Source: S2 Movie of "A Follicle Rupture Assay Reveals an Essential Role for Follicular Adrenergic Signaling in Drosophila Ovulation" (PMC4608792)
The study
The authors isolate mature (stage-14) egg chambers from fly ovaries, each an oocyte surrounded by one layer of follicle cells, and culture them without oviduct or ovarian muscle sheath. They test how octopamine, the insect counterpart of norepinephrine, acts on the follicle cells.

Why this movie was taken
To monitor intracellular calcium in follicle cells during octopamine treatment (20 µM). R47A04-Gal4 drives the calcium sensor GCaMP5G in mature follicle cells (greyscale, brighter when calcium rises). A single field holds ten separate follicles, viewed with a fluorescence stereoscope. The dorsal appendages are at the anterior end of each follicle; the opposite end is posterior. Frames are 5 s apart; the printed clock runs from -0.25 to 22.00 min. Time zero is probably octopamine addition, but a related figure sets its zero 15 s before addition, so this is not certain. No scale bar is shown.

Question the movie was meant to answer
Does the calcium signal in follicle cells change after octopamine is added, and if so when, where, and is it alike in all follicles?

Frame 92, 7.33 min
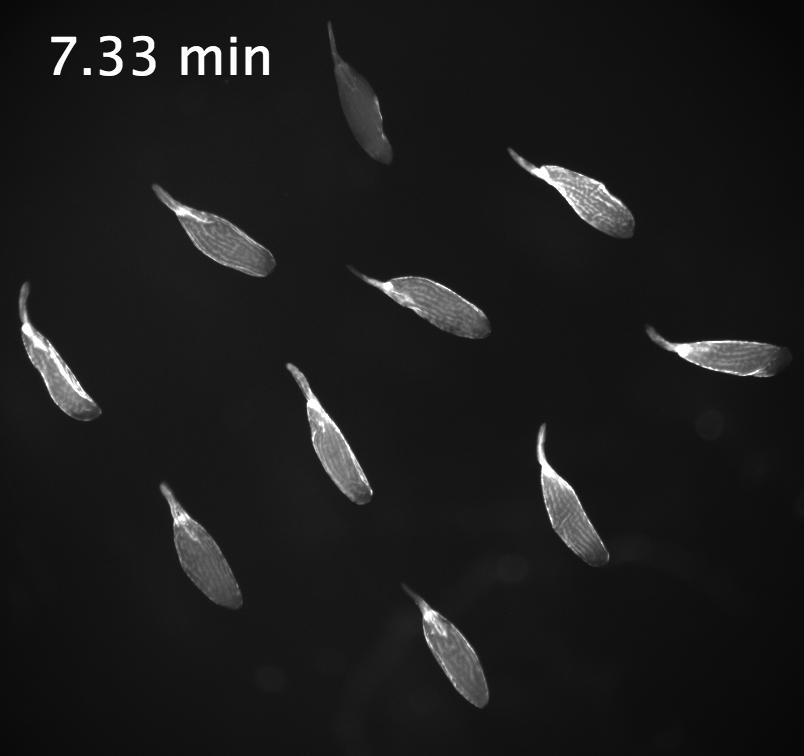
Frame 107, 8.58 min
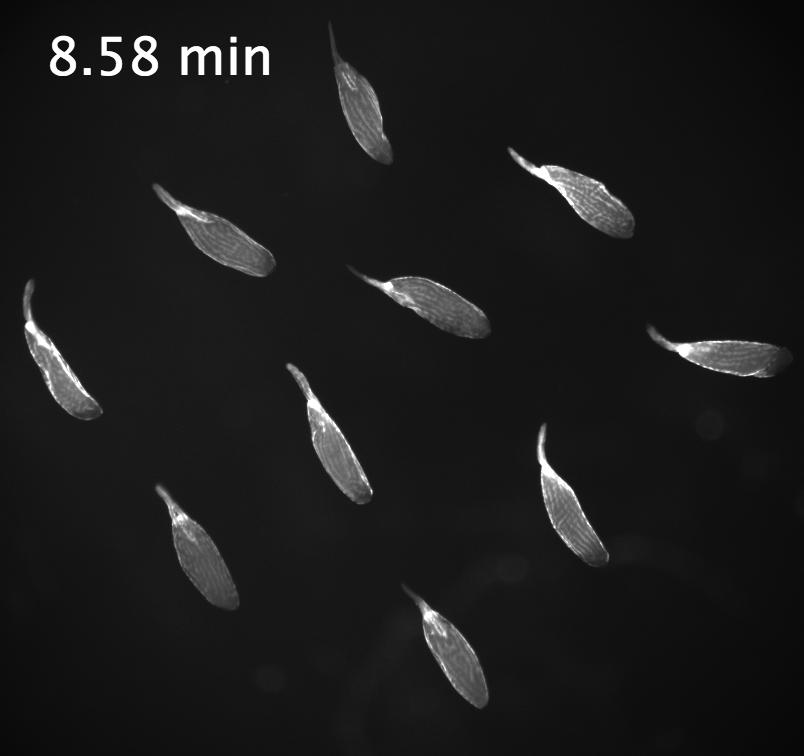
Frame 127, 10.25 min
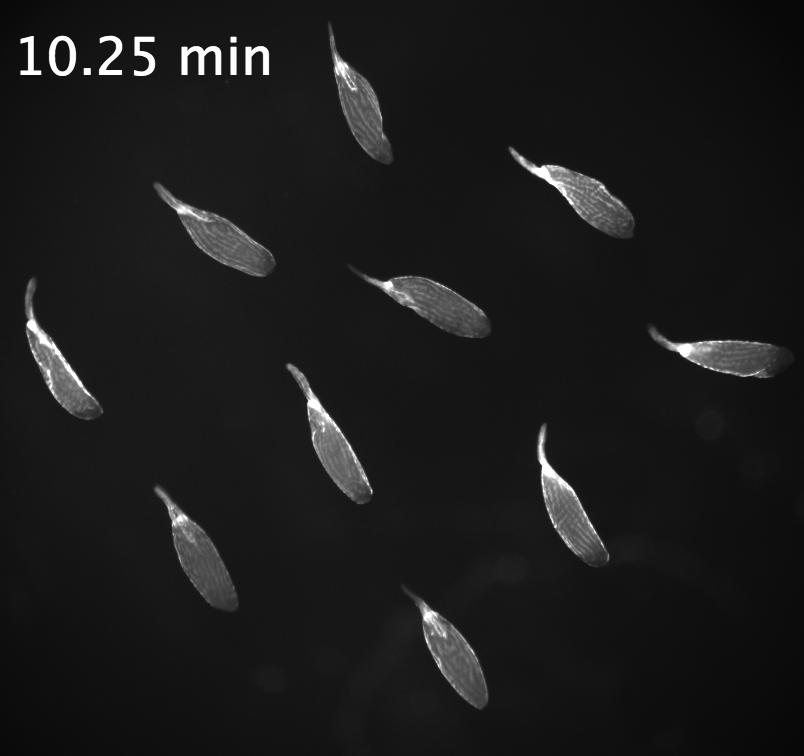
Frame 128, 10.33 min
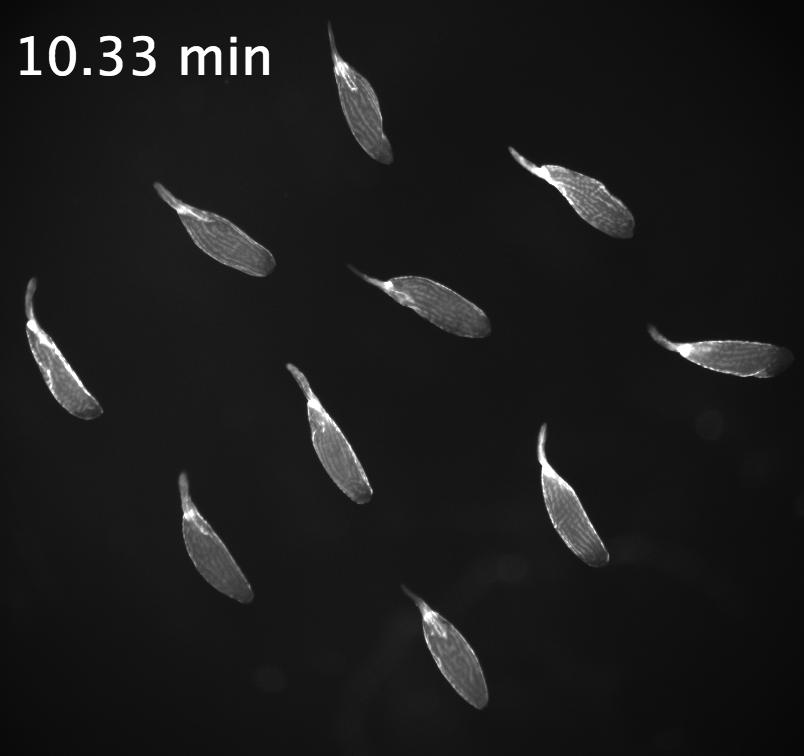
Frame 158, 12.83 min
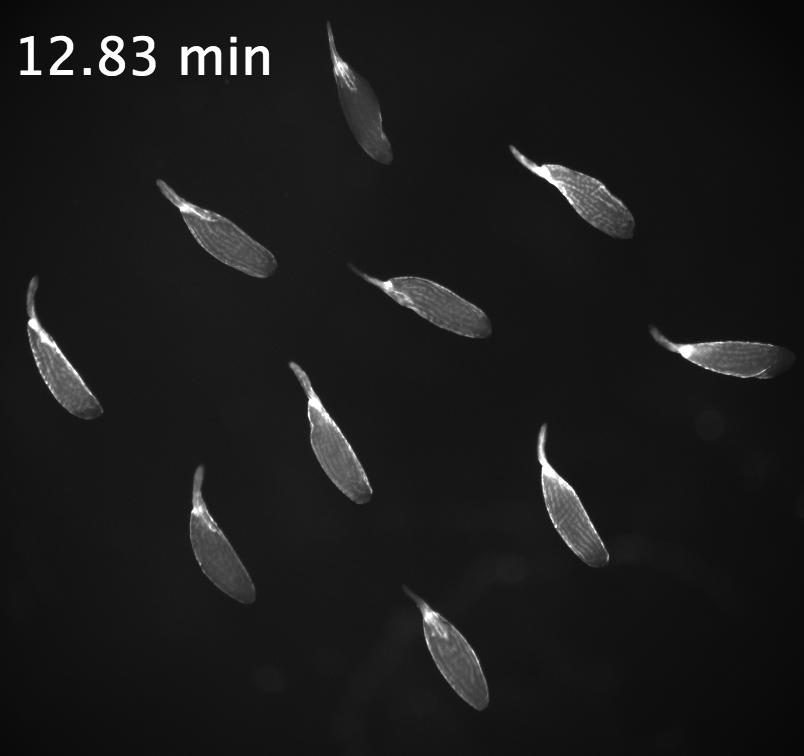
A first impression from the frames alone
Two layers pause at nearly the same age of their own response, not at the same bath time. Seen: the fourth responder starts at about 4.25 min, its body begins to fall at about 8.3 min, is lowest near 9.2 min and is back by about 10.1 min. The last responder starts at about 7.2 min, falls from about 12.0 min, is lowest near 12.8 min and refills by about 13.7 min. On each layer's own clock the minimum comes about 5 and 5.6 min after onset, although in bath time the two are about 3.6 min apart. Inference: a timer started by the layer's own response, such as store depletion and refilling, IP3 receptor inactivation or receptor desensitization, fits better than a change in the bath. With only two cases this could be coincidence, and the other eight layers show no clear pause.

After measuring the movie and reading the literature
Two follicles' calcium pauses share no common age
In two of ten fly follicles the calcium signal switched on by octopamine briefly drops and returns, but the drops do not come at the same time after each follicle's own start, because the early-dipping follicle had been given another follicle's start time.

After octopamine all ten follicles light up, each at its own time, and most then fade smoothly. Two of ten interrupt the fade. The first reader saw these pauses correctly but timed one against the wrong follicle, so the claimed shared age fails.

The last responder, at the top, starts near 7.2 min. From about 11.7 min its body darkens, first just behind the bright anterior patch, and by 12.8-13.1 min is no brighter than before stimulation. Signal then sweeps back within about 20 s. The appendage-base patch stays on. The upper-left follicle shows a weaker, incomplete version, lowest at 9.3 min. Outline, length and position hold, background is steady, and fixed patches give the same troughs in 3 of 3 places in each. These are best read as calcium changes.

The 4.25 min onset assigned to the 9.2 min dip belongs to the lower-left follicle, which has no dip to the end of the movie. The dipping follicle is flat to 5.6 min and lights at 5.75. The troughs come about 3.6 and 5.7 min after onset. With equal ages gone, the inferred timer has no support.

Each follicle may also dip a second time: the upper-left near 12.3 min, the top one near 9.6, about 3.2 min from the large dip in both. This is weak. The extra dips are 3-12%; quiet follicles give isolated patch minima of 3-8% and ratio troughs of 3-9%, and no third cycle is secure. If counted, they bring the pairs nearer in bath time than in age, which also speaks against the timer; but the other eight follicles show no whole-body dip.

Untested inference, about 65%: refractoriness and re-ignition of store calcium release in a coupled sheet. Wing discs fall to pre-stimulus level and re-ignite through IP3 receptors, stores and gap junctions, far more slowly. Younger follicle cells show innexin-dependent periodic waves. The upper-left follicle recovers posterior-first, unlike the top one, so no one wave direction can be claimed.

The source paper says signal rises around six minutes; S7 Fig shows one follicle without a pause. Fig 1, Fig 5, S5 Fig and S1 Table do not plot it. A later paper plots octopamine traces in stage-14 follicles; its plots and videos could not be inspected, so absence from print is not established. The other movie starts 20 min late, so repetition is untested.

Verdict: pauses real in 2 of 10, shared age not real, timer unsupported; the residue is a small case of a known kind.

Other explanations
1. Fixed timer from own onset (the reader's view). For: only the wrong 4.25 min onset. Against: ages 3.6 and 5.7 min. Not supported as stated; a loose 3-6 min delay is possible. About 5%.
2. Bath or illumination event. For: if the small dips count, troughs lie nearer in bath time (9.3 with 9.6; 12.3 with 12.9 min) than in age. Against: eight other follicles show no whole-body dip, background steady, troughs not simultaneous, large dips 3.6 min apart. About 10%.
3. Focus, rolling, drift. For: small patch minima occur in quiet follicles, and jitter at 14.8-15.9 min explains C's third dip. Against, for the large dips: outline and position hold, one edge and the anterior stay bright, texture goes and returns as a front, fixed patches agree. About 3% for large dips; considerably more for the small ones.
4. Receptor desensitization. May end the response but does not by itself explain re-ignition within about 20 s in A. About 10%.
5. Contraction or stretch gating. No length change above 1.2% in A or C during the dips. About 5%.

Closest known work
Nearest: PMC5317010 (opened in passages): wing discs given fly extract rise uniformly, then groups of cells fall to pre-stimulus levels, recover and oscillate; needs IP3R, stores, SOCE and gap junctions; IP3R refractoriness proposed. Same: plateau, fall to baseline, return. Differs: tissue, undefined agonist, slower (5-8 waves per hour; falls beginning after 30-60 min).
PMC5256874 (opened in passages): periodic Inx2-dependent calcium waves in outer follicle cells of developing egg chambers. Same lineage; differs in stage and in having no octopamine.
PMC5768419 (opened in passages): GCaMP5G dF/F0 traces and videos of stage-14 main-body follicle cells after 20 uM octopamine. Same assay; passages mention no dips; its figure and videos could not be viewed.
PMC10917510 (opened in passages): octopamine calcium transients in sperm storage organs. PMC2650798 and PMC6065002 (opened in passages): OAMB raises calcium, no oscillation in the passages.
Left as new: one large dip-and-return of the body sheet in 2 of 10 mature follicles under octopamine.

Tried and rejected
First tracking script returned nothing; replaced by a check. Follicle I was lost after about 15 min in a check and retracked in a check (area inflated before 6 min and briefly at 14.1 by merging with background; no dip found). Anterior trace of J has segmentation spikes. C's dip at 15.9 min and A's minima at 11.0 and 14.7 min were not used. Regular oscillation was considered and downgraded: small dips are in the range of single-patch minima in quiet follicles. No alignment significance test: two follicles cannot support one.

